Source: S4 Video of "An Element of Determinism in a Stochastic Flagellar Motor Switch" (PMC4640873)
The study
The authors measure how long the motor of the single polar flagellum keeps turning one way before it reverses, using video microscopy of freely swimming cells and, separately, optical trapping. When the motor turns counter-clockwise the flagellum pushes the cell (called forward swimming); when it turns clockwise the flagellum pulls the cell (backward swimming).

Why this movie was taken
It is one of four short example clips showing how motor reversals are identified from video. It shows a V. alginolyticus cell, strain YM4 (polar flagellum only, no lateral flagella), swimming freely in a 10 µm deep chamber. No fluorescent marker is described; the image is greyscale, single panel, with no labels or clock. The ensemble videos were taken with a 60× objective at 30 frames per second (about 33 ms per frame), 0.25 µm per original camera pixel. The clip looks cropped and enlarged, so its scale is uncertain; the buffer used for this clip is not stated.

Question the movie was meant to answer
How do the position and orientation of the cell body change from frame to frame around a motor reversal, and how precisely can its moment be placed?

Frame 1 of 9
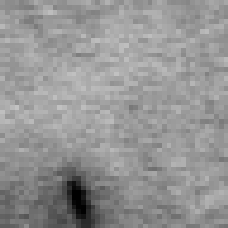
This Vibrio alginolyticus cell is a rod driven by one helical flagellum at a single pole, since strain YM4 has no lateral flagella. From other work, sodium ions flowing inward through PomA/PomB stator units turn the rotor, and phosphorylated CheY binding the rotor's switch complex favours clockwise rotation. Counter-clockwise rotation makes the flagellum push the body, clockwise rotation makes it pull, so a motor reversal sends the cell back along roughly its own axis without turning around. In this species the change from backward to forward swimming is typically followed by a flick, when the flexible hook buckles under compression and swings the body to a new heading. The clip tests whether successive body positions and orientations reveal the moment of reversal, to within about one 33 ms frame at the stated recording rate.

For now the cell is a single dark, elongated body near the edge of the field, its long axis tilted slightly from the vertical, with its lower end cut off or barely inside the crop. The flagellum is too thin to be seen here, so I cannot tell which pole carries it. One frame gives no velocity either, so the cell's swimming direction and the motor's rotation sense remain open.

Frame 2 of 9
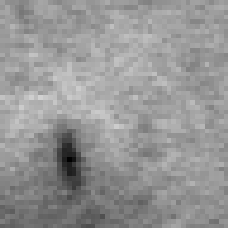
The motor is driving the cell in a straight run. The body has moved more than half its own length, led by the end that was already fully in view, and its lower end has now come inside the crop. The displacement lies close to the long axis, as expected when thrust comes from a flagellum at one pole, and diffusion could not carry a rod this size so far in about 33 ms. At this scale a bacterium stops almost at once without thrust, so the motor was probably turning for most of the interval. If each visible block is one camera pixel and the frames are consecutive, the speed is about 65 µm/s, plausible for sodium-driven Vibrio.

The axis has turned only several degrees toward the vertical, which body wobble or rotational diffusion could explain; it is not a flick. With the flagellum unseen, pushing and pulling still look identical. This heading is the baseline against which a reversal would show.

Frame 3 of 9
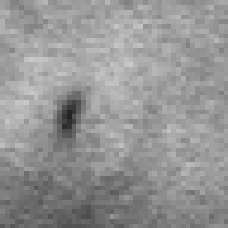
The motor is still driving the cell the same way, so no reversal shows in this interval. The body has advanced about seven-tenths of its own length, led by the same end, and the step (about 65 µm/s on the same scale) is close to the last one, consistent with roughly constant thrust.

The body axis, however, has swung about 20–25° through the vertical and now leans the other way, while the path falls between the old and new axes. That is more than rotational diffusion would be expected to produce in about 33 ms. The likeliest cause is wobble: the motor's torque makes the body counter-rotate, and a body slightly misaligned with its flagellum sweeps around the swimming direction. A real turn is also possible, but a flick is less likely because the cell shows no backtracking. The rod also looks shorter and slimmer, though it stands out from its surroundings as strongly as before, so tilting or a small change of focus is the probable reason. If it is wobble, the path should stay straight; after a turn, it should follow the new axis. Rotation sense remains unresolved.

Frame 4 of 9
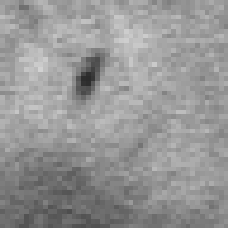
The motor is still driving the cell the same way, with no reversal: the body has advanced about four-fifths of its length, led by the same end, at about 70 µm/s, so thrust has stayed roughly constant. The new step lies close to the current long axis, and that axis has leaned about 10° further in the same sense as before. By the test set in the last note, this favours a real change of heading, so wobble alone now looks less likely as the cause of the earlier swing, though it may still contribute.

The cell is therefore probably following a curved path. One candidate is drag from a nearby chamber wall: the body and flagellum counter-rotate, so a wall pushes them sideways in opposite directions and steers the cell. Curving near a surface does not tell pulling from pushing, though: it is known for backward-swimming V. alginolyticus, but forward runs of the related V. cholerae also curve there (PMC8478464), and this cell's distance from the walls is unknown. A flick remains unsupported, because no backtracking preceded the turn.

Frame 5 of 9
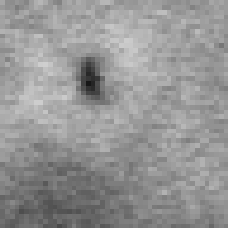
The run has broken off, and the motor probably reversed during this interval. After steps of about three-quarters of a body length, the cell shows almost no net movement: its centre lies less than a tenth of a body length back toward its former trailing end, a shift of about 0.2 µm that diffusion alone could produce. Drag stops a bacterium this small almost at once, so a pause could also hold it in place. Advance followed by retreat at similar speeds would give the same result, with the switch near mid-interval. Sustained backtracking would confirm a reversal.

The body axis has also swung roughly 35–40° back through the vertical, well beyond what diffusion should produce in one frame. The former trailing end is broadened toward the side it is swinging to, as if the body was still turning while the frame was exposed. The swing may come from changing torque and load on the hook as rotation switches, from continued wobble, or from an early flick. A flick would imply a change from pulling to pushing, but the swing alone cannot establish that. Because the lean has reversed, the curved path and wall steering I favoured last time now look less secure, and wobble is again a good candidate.

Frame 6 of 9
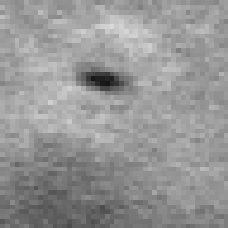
The motor has most likely switched from pulling to pushing, and the cell is probably flicking. The body axis swung about 65–70° more in about 33 ms, in the same sense as the last swing, for just over 100° in two intervals. That is far beyond diffusion, and the one-way turn makes wobble, which I favoured last time, a poor explanation; the previous swing was probably the flick's start.

If I follow the smaller rotation, the former trailing end swept about twice as far as the former leading end. The centre shifted about a quarter of a body length toward the former trailing end, close to the new axis, at only about 19 µm/s. This fits a flagellum at the former leading pole that pulled under clockwise rotation and now pushes counter-clockwise, compressing the hook until it buckles. In other work, the hook typically buckles within about 10 ms of this switch (PMC8478464), so reversal probably came in the previous interval. With an abrupt switch from full running speed to a retreat as slow as this one, that interval's near-zero net shift would put it early, within the first several milliseconds. A run along the new axis, led by the former trailing end, would support this.

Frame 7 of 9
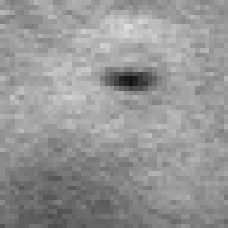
The motor is now probably pushing, and the flick is essentially over. The body moved roughly half its length along its new axis, led by what I track as the former trailing end. That is the run predicted for counter-clockwise rotation after a pull-to-push switch, so the sequence of stall, large swing and departure with the other end first now hangs together. The axis turned only about 10° more, in the same sense as the flick, so the buckled hook has probably straightened and thrust is back in line with the body.

The step is shorter than those before the reversal. The cell may still have been recovering from the flick early in the interval, or swimming partly out of the focal plane; a real speed difference is also possible. Identifying the ends still assumes the smaller rotation last time. The reversal remains best placed between frames 4 and 5, since the reorientation came after it.

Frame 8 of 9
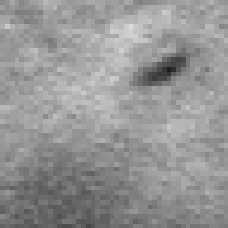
The motor is still pushing with no second reversal, because the cell advanced a little over half a body length with the same end leading. Its reorientation was not finished, however. The axis turned roughly 30° more, in what I track as the same sense as the flick, so my last note was too quick to call the hook straight again.

The path runs between the old and new axes, as expected for a body that turns while being pushed. The hook may still be bent, leaving thrust off-axis, or the body may be wobbling around its new swimming direction, as may have happened before the reversal. The uneven turning, about 10° and then 30°, fits either. Wobble should swing the axis back, whereas a finished flick should leave it steady.

The cell is also gaining speed step by step: about 19 µm/s during the main swing, 44 in the next interval and 54 now, still below the 65–70 before the stall. That pattern favours gradual recovery of thrust along the body, perhaps as the hook straightens or the motor comes up to speed, over a pushing mode that is simply slower. Swimming that tilts out of the focal plane could hide part of the movement. In V. cholerae forward and backward runs have similar average speeds (PMC8478464).

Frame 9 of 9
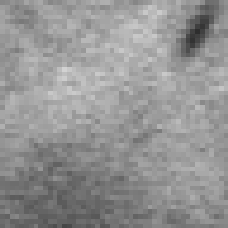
The motor is still pushing, and the cell has more than regained its speed: the same end leads, and the body advances about three-quarters of its length, roughly 80 µm/s on the same scale against 65–70 before the reversal. Speed has now risen in every interval since the stall. That supports a delayed recovery from the flick, though movement turning back into the focal plane could add to the apparent gain, and the body now reaches the edge of the field, which makes this step less exact.

The body turned about 30° more in the flick's sense instead of swinging back. The path ran between the old and new axes, and has itself bent. That favours a real turn over wobble alone. The hook may still hold the flagellum off-axis, or a nearby wall may be steering the cell; a flick this prolonged would be unusual.

My estimates add up to nearly a half-turn since frame 4, so the cell again heads roughly its original way, apparently with ends exchanged. That exchange rests on the smaller-rotation assumption at frame 6. The reversal remains best placed between frames 4 and 5, precise to about one frame; its rotation sense is inferred.

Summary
A single polar flagellum propels this cell, pushing the body during counter-clockwise motor rotation and pulling it during clockwise rotation. In other work, sodium flow powers the motor and CheY-phosphate favours clockwise rotation (PMC7505661). Times assume consecutive frames 33 ms apart, starting at zero; speeds assume each block is one 0.25 µm camera pixel.

From 0 to 100 ms (frames 1–4) the cell ran steadily, led by one end, at roughly 65–70 µm/s. Its axis swung during the run, through wobble or a curving path. Between 100 and 133 ms net progress nearly stopped and the axis swung by 35–40°; the motor probably reversed here. By 167 ms the axis had turned just over 100° in all. From then until 267 ms the cell left along a new course, speeding up in every interval and still turning in the same sense. Pull-to-push switching followed by a flick, in which the compressed hook buckles, best explains this sequence, but neither flagellum nor rotation sense was visible.

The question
This movie answers the question partly. Around the reversal, the body stopped advancing, with a net shift of less than a tenth of its length that diffusion could explain (frames 4–5), rotated strongly while moving about a quarter of a length toward its former trailing end (frames 5–6), then departed, apparently with ends exchanged (frames 6–9). The stall places the reversal between frames 4 and 5, to about one frame (33 ms); allowing for ambiguity, between frames 4 and 6. If the switch was abrupt, the small net shift puts it about 5 ms after frame 4 for a retreat as slow as the next step, or about 15 ms for a retreat at full speed. Confirming that would require the path within the interval.

The weak point is end identity. Because the poles look alike, a larger opposite rotation would make this a stall and sharp turn without reversal. There was no long retreat along the old path to exclude that, unlike the paper's fast push-to-pull example (S1 Video), where the cell runs straight back along its track. Broadening of the trailing end toward the swing in frame 5 supports the first part of the tracked rotation, but only modestly.

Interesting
First, the cell kept turning for about 100 ms after the main swing (frames 6–9), roughly 70° more. In the paper's fast pull-to-push example (S3 Video) the axis swings about 60° in one interval and then stays nearly steady. Flick angles vary with cell size (PMC5774696), but here the hook may have stayed bent, or a wall may have steered the cell. I am fairly sure of the turning, unsure of the cause. High-speed imaging of a labelled flagellum at known wall distances would separate these.

Second, speed returned gradually: about 7 µm/s net during the stall, then 19, 44, 54 and 80. Off-axis thrust from a bent hook, slow build-up of motor speed or swimming out of the focal plane could explain this. Switching measured in other flagellar motors takes about 19 ms on average with a broad spread (PMC3359969), so a slow switch could account for the stall more easily than for the whole recovery. Confidence in the rise is moderate, in its cause low, from one event; three-dimensional tracking of many reversals would test it.

Third, the axis swung about 20–25° between frames 2 and 3 while the cell kept advancing. Body counter-rotation with a misaligned flagellum is plausible, with moderate confidence. Faster imaging should reveal periodic wobble, with a frequency that changes with sodium concentration.

